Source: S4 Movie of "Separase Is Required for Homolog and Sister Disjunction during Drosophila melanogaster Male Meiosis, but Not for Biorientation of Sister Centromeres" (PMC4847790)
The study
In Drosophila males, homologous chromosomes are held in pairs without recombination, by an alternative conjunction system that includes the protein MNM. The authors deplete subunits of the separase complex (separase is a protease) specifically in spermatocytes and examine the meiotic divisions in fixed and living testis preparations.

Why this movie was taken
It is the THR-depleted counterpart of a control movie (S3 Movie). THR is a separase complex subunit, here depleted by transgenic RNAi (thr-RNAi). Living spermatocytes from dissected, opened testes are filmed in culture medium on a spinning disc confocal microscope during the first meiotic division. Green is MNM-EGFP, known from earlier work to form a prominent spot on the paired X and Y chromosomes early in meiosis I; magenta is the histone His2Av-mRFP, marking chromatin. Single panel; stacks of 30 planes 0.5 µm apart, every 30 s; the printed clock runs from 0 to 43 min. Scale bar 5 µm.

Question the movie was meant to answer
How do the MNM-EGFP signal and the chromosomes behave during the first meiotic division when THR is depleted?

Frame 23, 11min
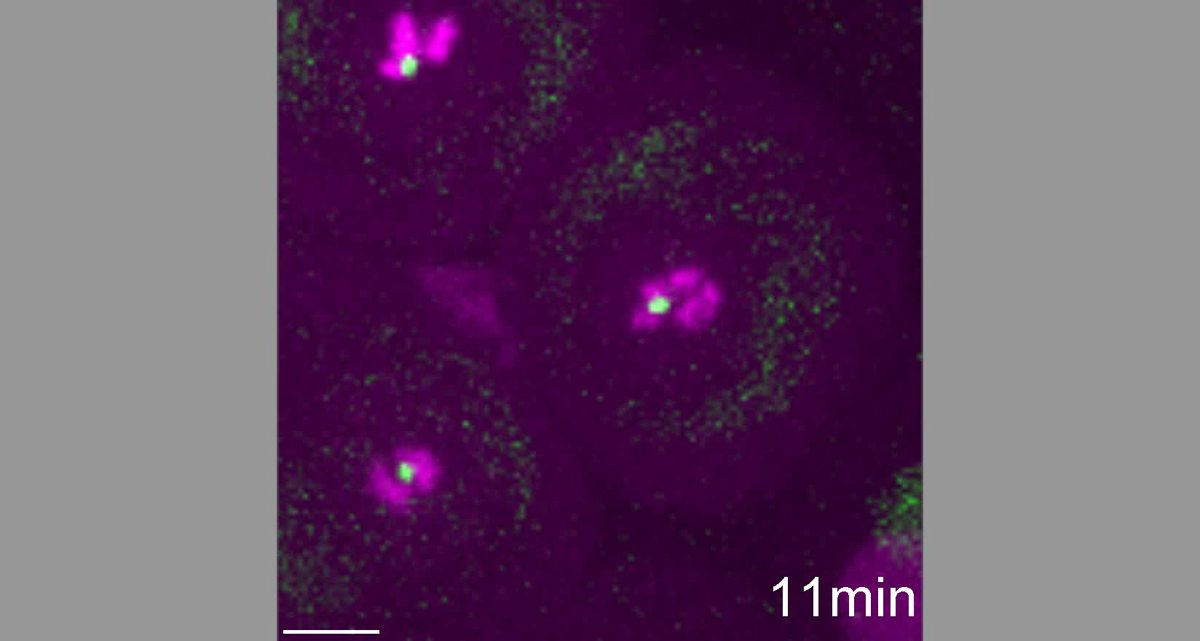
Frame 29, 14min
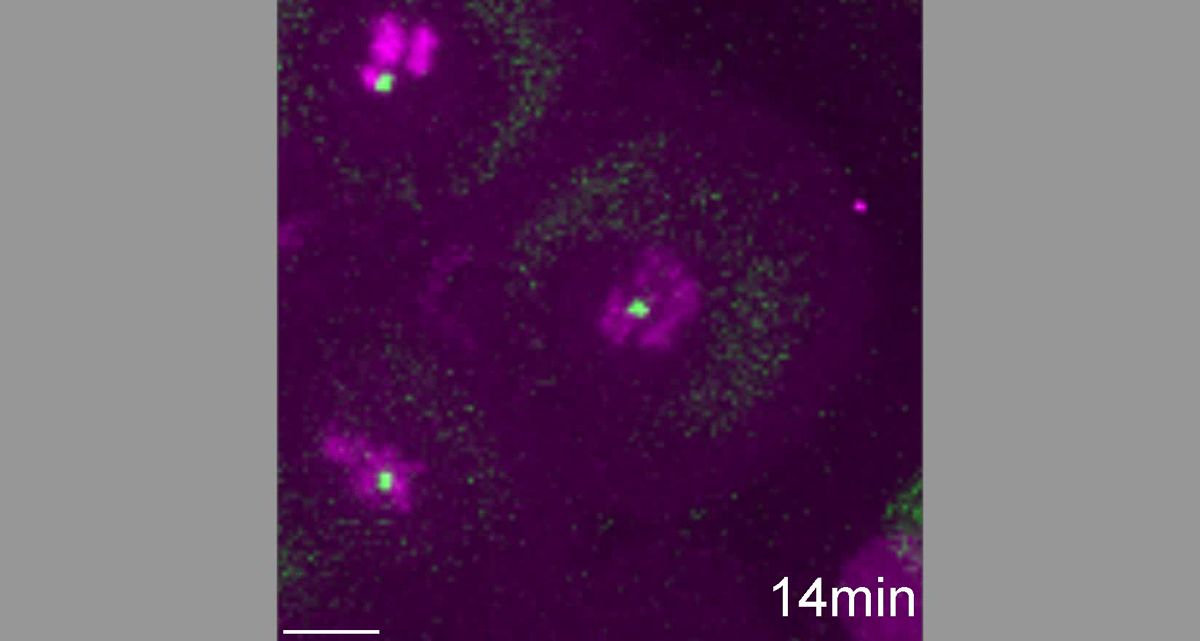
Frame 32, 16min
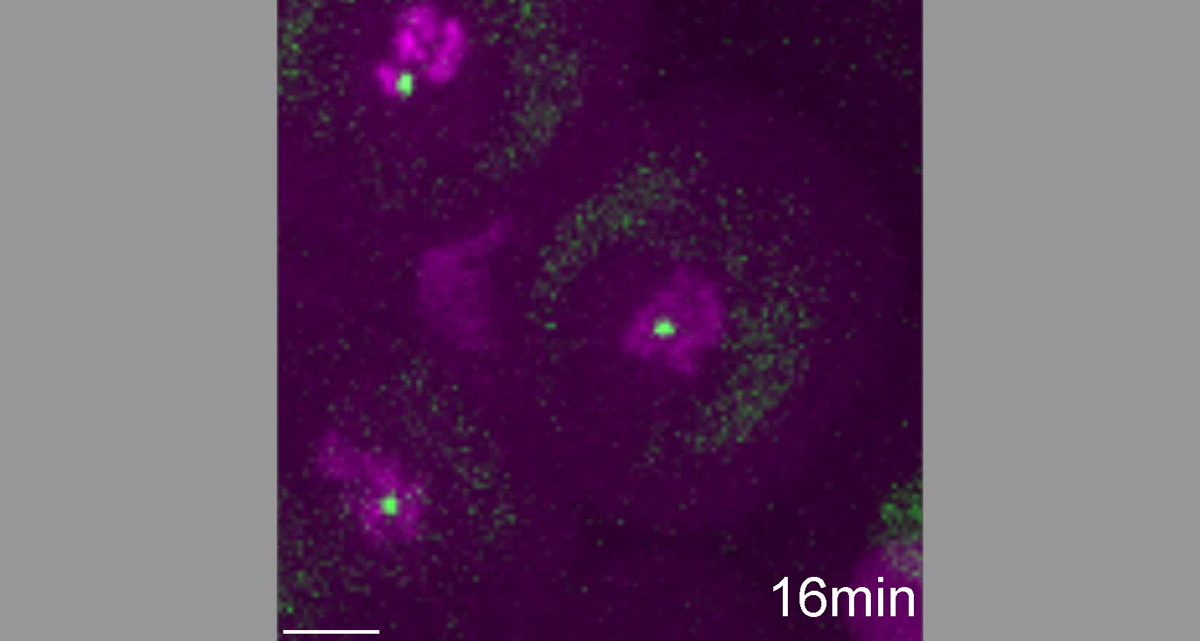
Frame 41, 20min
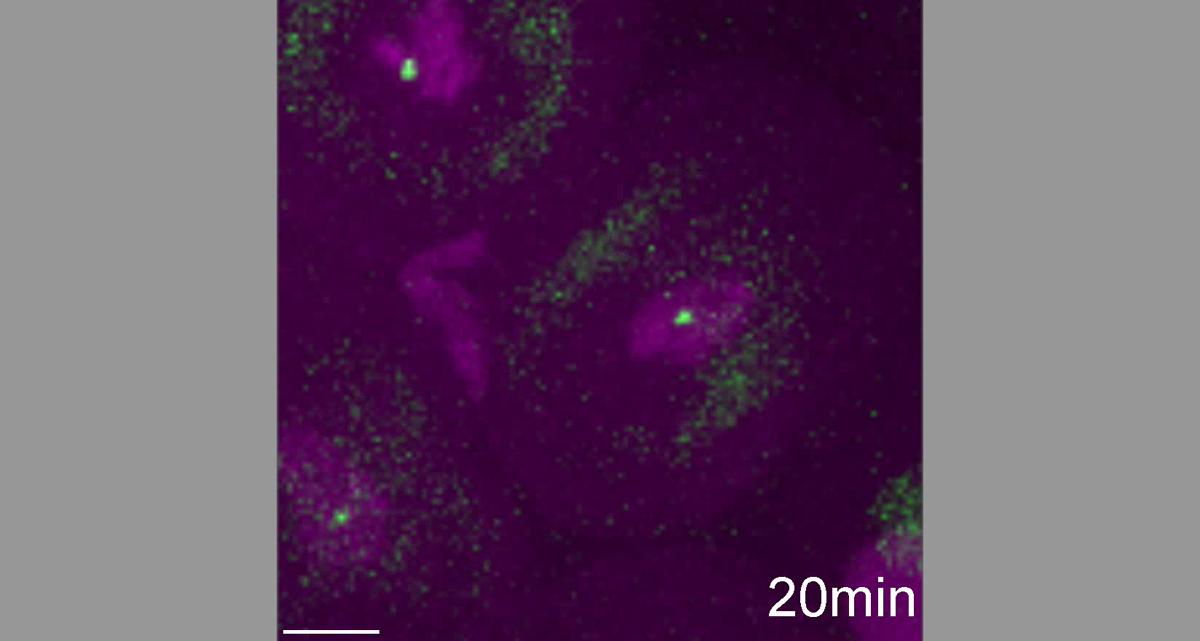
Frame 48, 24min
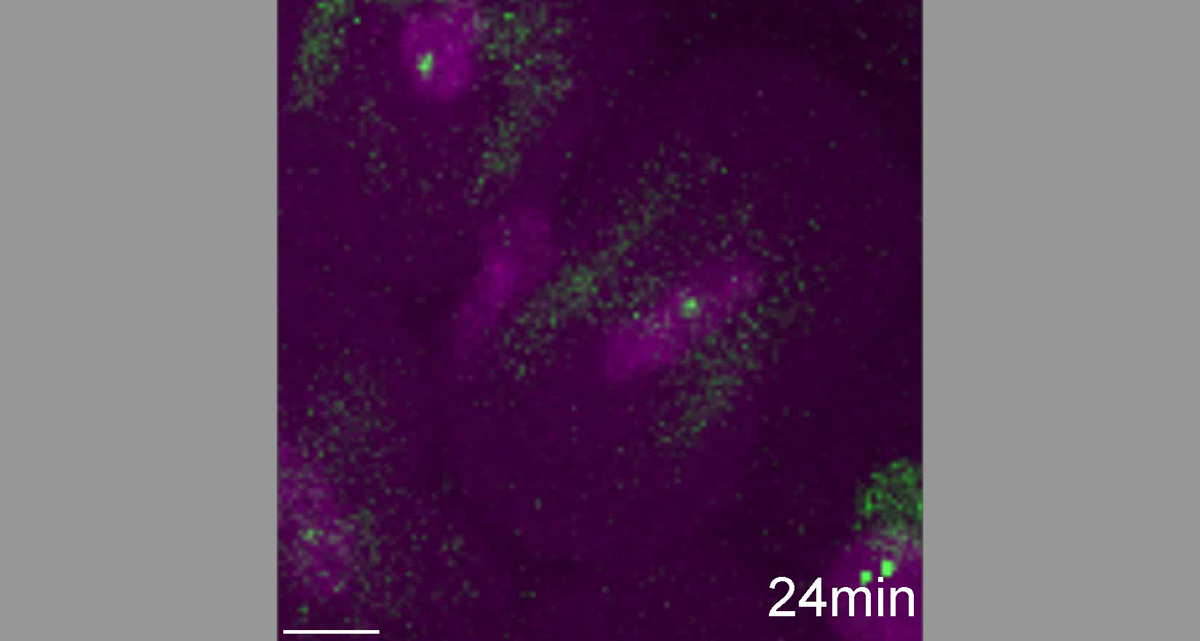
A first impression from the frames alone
Chromatin loses its condensed shape minutes before the spindle elongates it, with homologs still joined. The frames show sharp His2Av masses merging into one dim, rounded patch between about 12 and 16 min. Lengthening begins only from about 19 min and reaches roughly 9.5 µm at 24 min. Normally, homolog release, poleward movement and the start of decondensation run close together. Here homologs stay linked, so the condensation change appears without separation. I infer that exit from division is timed independently of homolog release, and that the later stretching acts on already softened chromatin. This could explain why the cell forms a smooth bar rather than taut, discrete bivalents.

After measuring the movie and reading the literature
Joined chromosomes still loosen before the cell elongates
In five of five measured fly sperm-forming cells that cannot cut paired chromosomes apart, the chromosomes still lost their compact form, and in the three where order was measured most of this came before the main lengthening; the original paper already shows this.

What cannot be tested comes first. The movies are projections with no marker of cell-cycle exit, so neither spindle tilt nor what times the softening can be settled here.

Male fly spermatocytes must dissolve a link between homologs at the end of meiosis I. With the separase subunit THR depleted, the link stays. The first reader noticed that chromatin nevertheless softens into one dim patch before it is drawn into a bar.

The observation is real. In the central cell the histone peak falls from 173 at 8 min to 49 at 17 min while its area grows from 6.5 to 17 µm2. The main lengthening, from about 5.5 to over 8 µm, follows between 18 and 24 min, though a small extension accompanies the dimming. Background and an unrelated nucleus are steady, and two neighbours soften at their own times.

Softening without separation occurs in five of five measured depleted cells from three movies. Softening mostly before lengthening holds in three of three measured; by eye a fourth agrees and a fifth does not. In controls the chromatin dims too, while homologs travel apart, and in one of two tracked control cells dimming also starts before the poles part. So the order itself is not peculiar to depletion. The fall takes 5-9 min in five depleted cells and 7-10 min in three control cells: no slower, but too few to call equal.

The mechanical idea needs correcting. In the one S6 cell with marked centromeres, their span grows from 3.7 to 6.6 µm, beginning while chromatin is compact and overlapping the dimming; it then drops to 5.6 and later rises again. One S2 cell behaves similarly in chromatin length, with a noisy baseline. The S4 cell shows no such fall-back, perhaps because its spindle is tilted: the clear zone is nearly round until 17 min. Compact bivalents are thus pulled first, and only the later bar is softened chromatin.

The source paper already contains the main point. Fig 2B shows the rounded, undivided, MNM-positive mass at loss of visible arms and the bar 13 min later. S7 Fig places decondensation 5-6 min after late metaphase and states that timing is unchanged; the text rules out premature exit. The nearest later paper describes the bridge forming in parallel with decondensation. Mitotic work in which slow separation delays exit would predict a delay, which is not evident, but onset was not measured.

What remains is a possible fall-back between two stretches, in two of three cells. The finding itself is sound but ordinary.

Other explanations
1. Bleaching, clipping or focus: against, stable background and corner nucleus, staggered neighbours, no clipping during the fall in S4. About 3%.
2. Tilt hides early stretch along depth in S4. For: round dark zone to f34, early stretch in S6 and S2 A. Cannot explain the loss of distinct chromosomes. As sole explanation 7%; as contributor to the apparent order about 60%. Not testable on projections.
3. Premature exit or slippage: against, centromere groups are pulled apart before most of the softening in S6 (1 of 1 cell measured), and the authors exclude it. About 5%.
4. Softening delayed because separation failed ('ruler' model, PMC6706241): against, durations are not longer. A delay in onset was not measured; the authors report unchanged timing. About 10%.
5. Spindle elongation delayed by joined homologs. For: S2 A poles clearly part about 10 min after first stretch, against about 2-5 min in 2 control S1 cells. Against: S2 top cell elongates and furrows within 6-8 min; the lower S2 A pole is lost after f26. Cannot tell.

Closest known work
PMC4847790 (source; opened): same finding in Fig 2B and S7 Fig; what is left is numbers.
PMC7529252 (opened passages; nearest other paper): after THR depletion a 'massive chromosome bridge' forms 'in parallel with chromosome decondensation during exit from M I'; with noncleavable UNO, bridging during anaphase I is often followed by cutting of the decondensing chromatin; normal cells show slow bivalent stretching before separation. Left as new: only a possible centromere fall-back between two stretches, not stated in the passages read.
PMC6706241 (opened passages): incomplete or slow separation delays exit in mitotic fly and human cells; different cells and perturbation, and no such delay evident here.
PMC2938479 (abstract only): stretching and recoil in yeast anaphase with residual cohesion, ending in separation.
PMC9767379, PMC7529219 (openings only): the homolog linker.

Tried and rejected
Texture (coefficient of variation in the mask) stayed 11-20% and found no transition. The fixed-axis kymograph lost the S4 cell after 30 min. First S6/S5 centromere measurement took in neighbouring cells; redone with a tight box for S6 only; S5 numbers are not relied on. After f37 the S6 box loses the outermost centromeres. Pole tracking is unreliable for S2 A after f26 and S1 B after f60. A claim of delayed spindle elongation was dropped: one S2 cell for, one against.

